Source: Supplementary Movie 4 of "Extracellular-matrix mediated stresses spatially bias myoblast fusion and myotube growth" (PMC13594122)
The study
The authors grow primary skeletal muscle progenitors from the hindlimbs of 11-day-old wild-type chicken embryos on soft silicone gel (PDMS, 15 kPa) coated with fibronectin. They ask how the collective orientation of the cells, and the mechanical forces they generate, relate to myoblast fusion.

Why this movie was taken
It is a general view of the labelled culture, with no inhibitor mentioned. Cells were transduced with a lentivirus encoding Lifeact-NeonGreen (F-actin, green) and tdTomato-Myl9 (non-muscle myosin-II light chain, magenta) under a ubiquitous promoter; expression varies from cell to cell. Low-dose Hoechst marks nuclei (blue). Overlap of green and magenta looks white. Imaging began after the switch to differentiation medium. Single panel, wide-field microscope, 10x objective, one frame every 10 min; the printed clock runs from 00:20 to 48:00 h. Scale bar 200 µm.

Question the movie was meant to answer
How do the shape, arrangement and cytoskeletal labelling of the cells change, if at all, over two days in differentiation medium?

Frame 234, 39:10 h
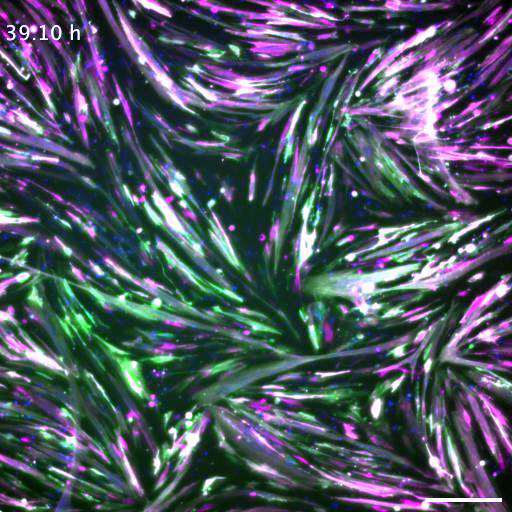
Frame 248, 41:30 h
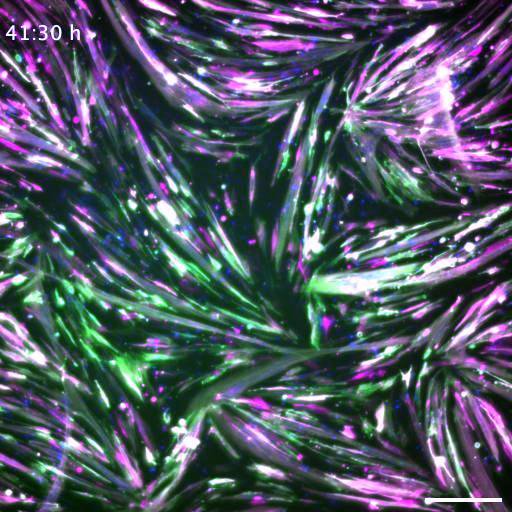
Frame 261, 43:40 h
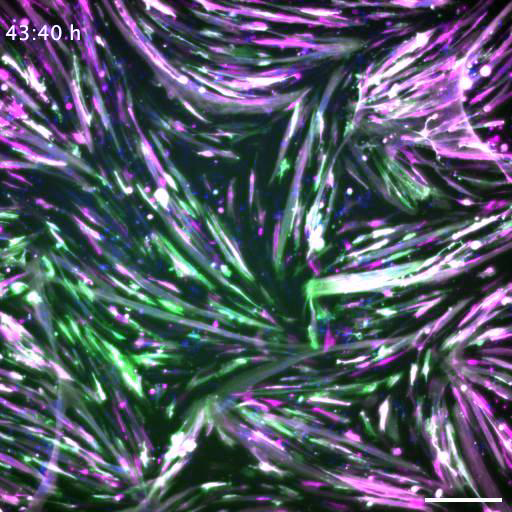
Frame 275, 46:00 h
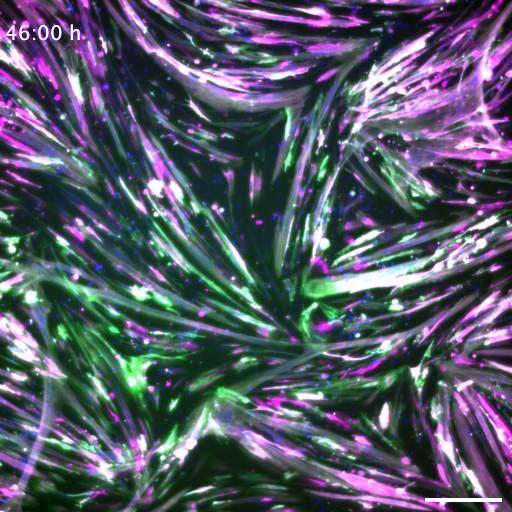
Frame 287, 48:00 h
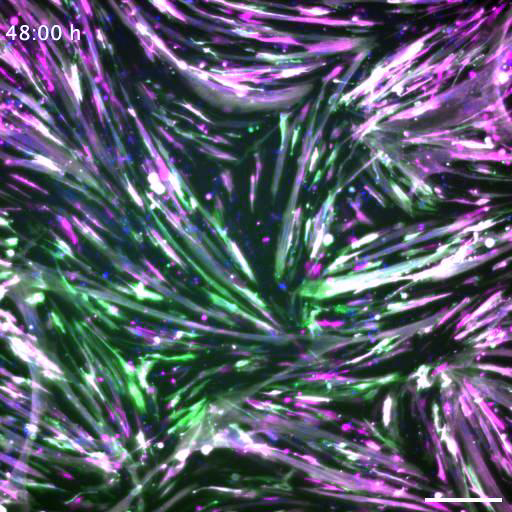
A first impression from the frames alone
A thick ragged bar becomes a thin smooth arc that keeps advancing while bowed backward. At 41:10-41:30 the front is ragged and studded with bright bodies. By 42:30 it is a thin, smooth Lifeact- and Myl9-rich line, bowed toward the old head, and it moves on through 45:10 before becoming less regular near 46:00. A pinned edge under line tension takes this shape, but such tension should hold the edge back. Its advance therefore implies traction, a push from behind, or moving anchor points. A supracellular actomyosin cable is inferred; the signal could also be cells stretched along a fold or overlap.

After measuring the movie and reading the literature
Curved edge of an advancing muscle-cell layer
At one comet-shaped meeting point of chicken muscle cells in one movie, a ragged front became a thin bright arc that kept moving past still neighbours, curved so that tension along it, if present, would pull it forward.

This is one front in one movie, and the decisive tests (z-stack, laser cut, traction at the arc) cannot be run here. My one overlap test failed its control. Layering and tension are therefore inferred.

Myoblasts curve around a comet (+1/2) defect at upper right. From about 33 h a bright band at the comet head leaves it and moves toward the tail. The reported event is a late phase of this.

The observation holds. At 41 h the upper front is a broad bar with round bodies; by 42:30 it is a thin line bright in both reporters. Roughness fell from 5.5-7.3 to 2.5 um and upper width from about 30 to 18 um. Part of this is round bodies leaving; the lower half was already narrow and changed little. Average speeds were 15-28 um/h by row, with shorter windows at 8-33 um/h and one late reversal near the image border. Drift is negligible.

The interpretation needs correcting. The centre of curvature lies ahead of the front in 15 of 15 tabulated frames. If the arc is under tension, that tension pulls its middle forward, as at concave epithelial edges (PMC4510701; PMC10482382). The claimed conflict with advance disappears, though this does not show that tension exists. Moving anchors remain possible; the lower end leaves the field.

Velocity was 14-20 um/h near the rim, mostly -3 to 5 farther than 60-80 um behind, and near zero more than 40 um ahead. This disfavours a push from behind. Against my reading: the values behind may belong to another layer; motion was faster again near the old head in two of three windows; later flattening was clear in only two of four row ranges; and curvature fell in one of four when the arc formed.

The wider process is known. In C2C12 cultures, stationary +1/2 defects split into two layers and head cells move over the tail at 15 +/- 7 um/h (PMC10019763). Site, direction and speed agree, but the opposite motion of the tail layer was not seen here. I found no such front in the source paper's searched text or the supplementary pages viewed; main figures were not available, and Supplementary Figs 1, 2, 6 and 8-13 were not viewed.

What is left as possibly new is the smooth concave rim itself, in one example. A second comet in this movie did not show it by eye, and none of four other movies could test it. A fold, stretched cells or one broad myotube would look similar. A z-stack, then cutting the arc, would decide.

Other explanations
1. Round bodies detach and unveil an already smooth edge. For: a body is ahead of the edge at 254; the lower edge was already thin; rows 105-149 changed little in roughness. Against: curvature also rose in 3 of 4 row ranges. Real contribution 65%; compatible with the best explanation.
2. Rim of a fold, or cells stretched end to end. For: wide field at 2.6 um/px cannot separate these, and a layer edge seen edge-on is bright in both reporters. Against: unbroken line for over 100 um. 35%.
3. One broad flat myotube or myosac. For: uniform colour behind the rim (sd of log green/red 0.09-0.15 against 0.47-0.60 in mixed fields; patch sizes unmatched). Against: nuclei unreadable, fibres inside. 30%; compatible with the best explanation.
4. Push from behind. For: faster motion near the old head in window 2. Against: a slow zone lies between that and the rim. 10%.
5. Passive recoil of a torn sheet. For: starts at a comet head. Against: advance lasts over 10 h without clear decay. 15%.
6. Same-plane displacement, with neighbours pushed aside or replaced. For: no z data, and the overlap test was uninformative. Against: cells ahead stay still until the front arrives. 20%.
7. Drift, focus or splice. Against: checks. Under 2%.

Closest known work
Nearest, PMC10019763 (opened; searched passages): C2C12 and stationary +1/2 defects; head cells move collectively on top of the tail at 15 +/- 7 um/h; 14 of 15 stationary final defects gave bilayers. Same: site, direction, similar speed. Differs: glass, mouse line, tail layer moves the opposite way at 12 +/- 4 um/h (not seen here); returned passages do not describe a smooth concave actomyosin rim, but its movies and figures were not viewed.
PMC4510701 (opened): epithelial edges that are concave toward the gap carry uninterrupted cables and advance faster. Differs: epithelium closing a gap.
PMC10482382 (opened): model in which cables pull cells forward at concave fronts. Differs: theory.
PMC4309897 (abstract only): closure over non-adherent gaps by supracellular tension.
PMC13594122 (source, opened): defects and stress; no such front found.
Left as new: only the smooth concave rim at this one front.

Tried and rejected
Overlap test: image texture at the same place before and after the front passed, median r 0.12 (n = 126) against null 0.04 (p = 0.02, patches not independent), but uncrossed control patches gave 0.00: uninformative. Nuclei by blue minus red: compression blocks and bleed-through. First velocity script gave no output and was rewritten. Movie 1: cell heaps seen, no resolvable front. Flattening as proof of tension: clear in only 2 of 4 row ranges, not used. Myosin enrichment relative to actin: not claimed, red is near saturation.

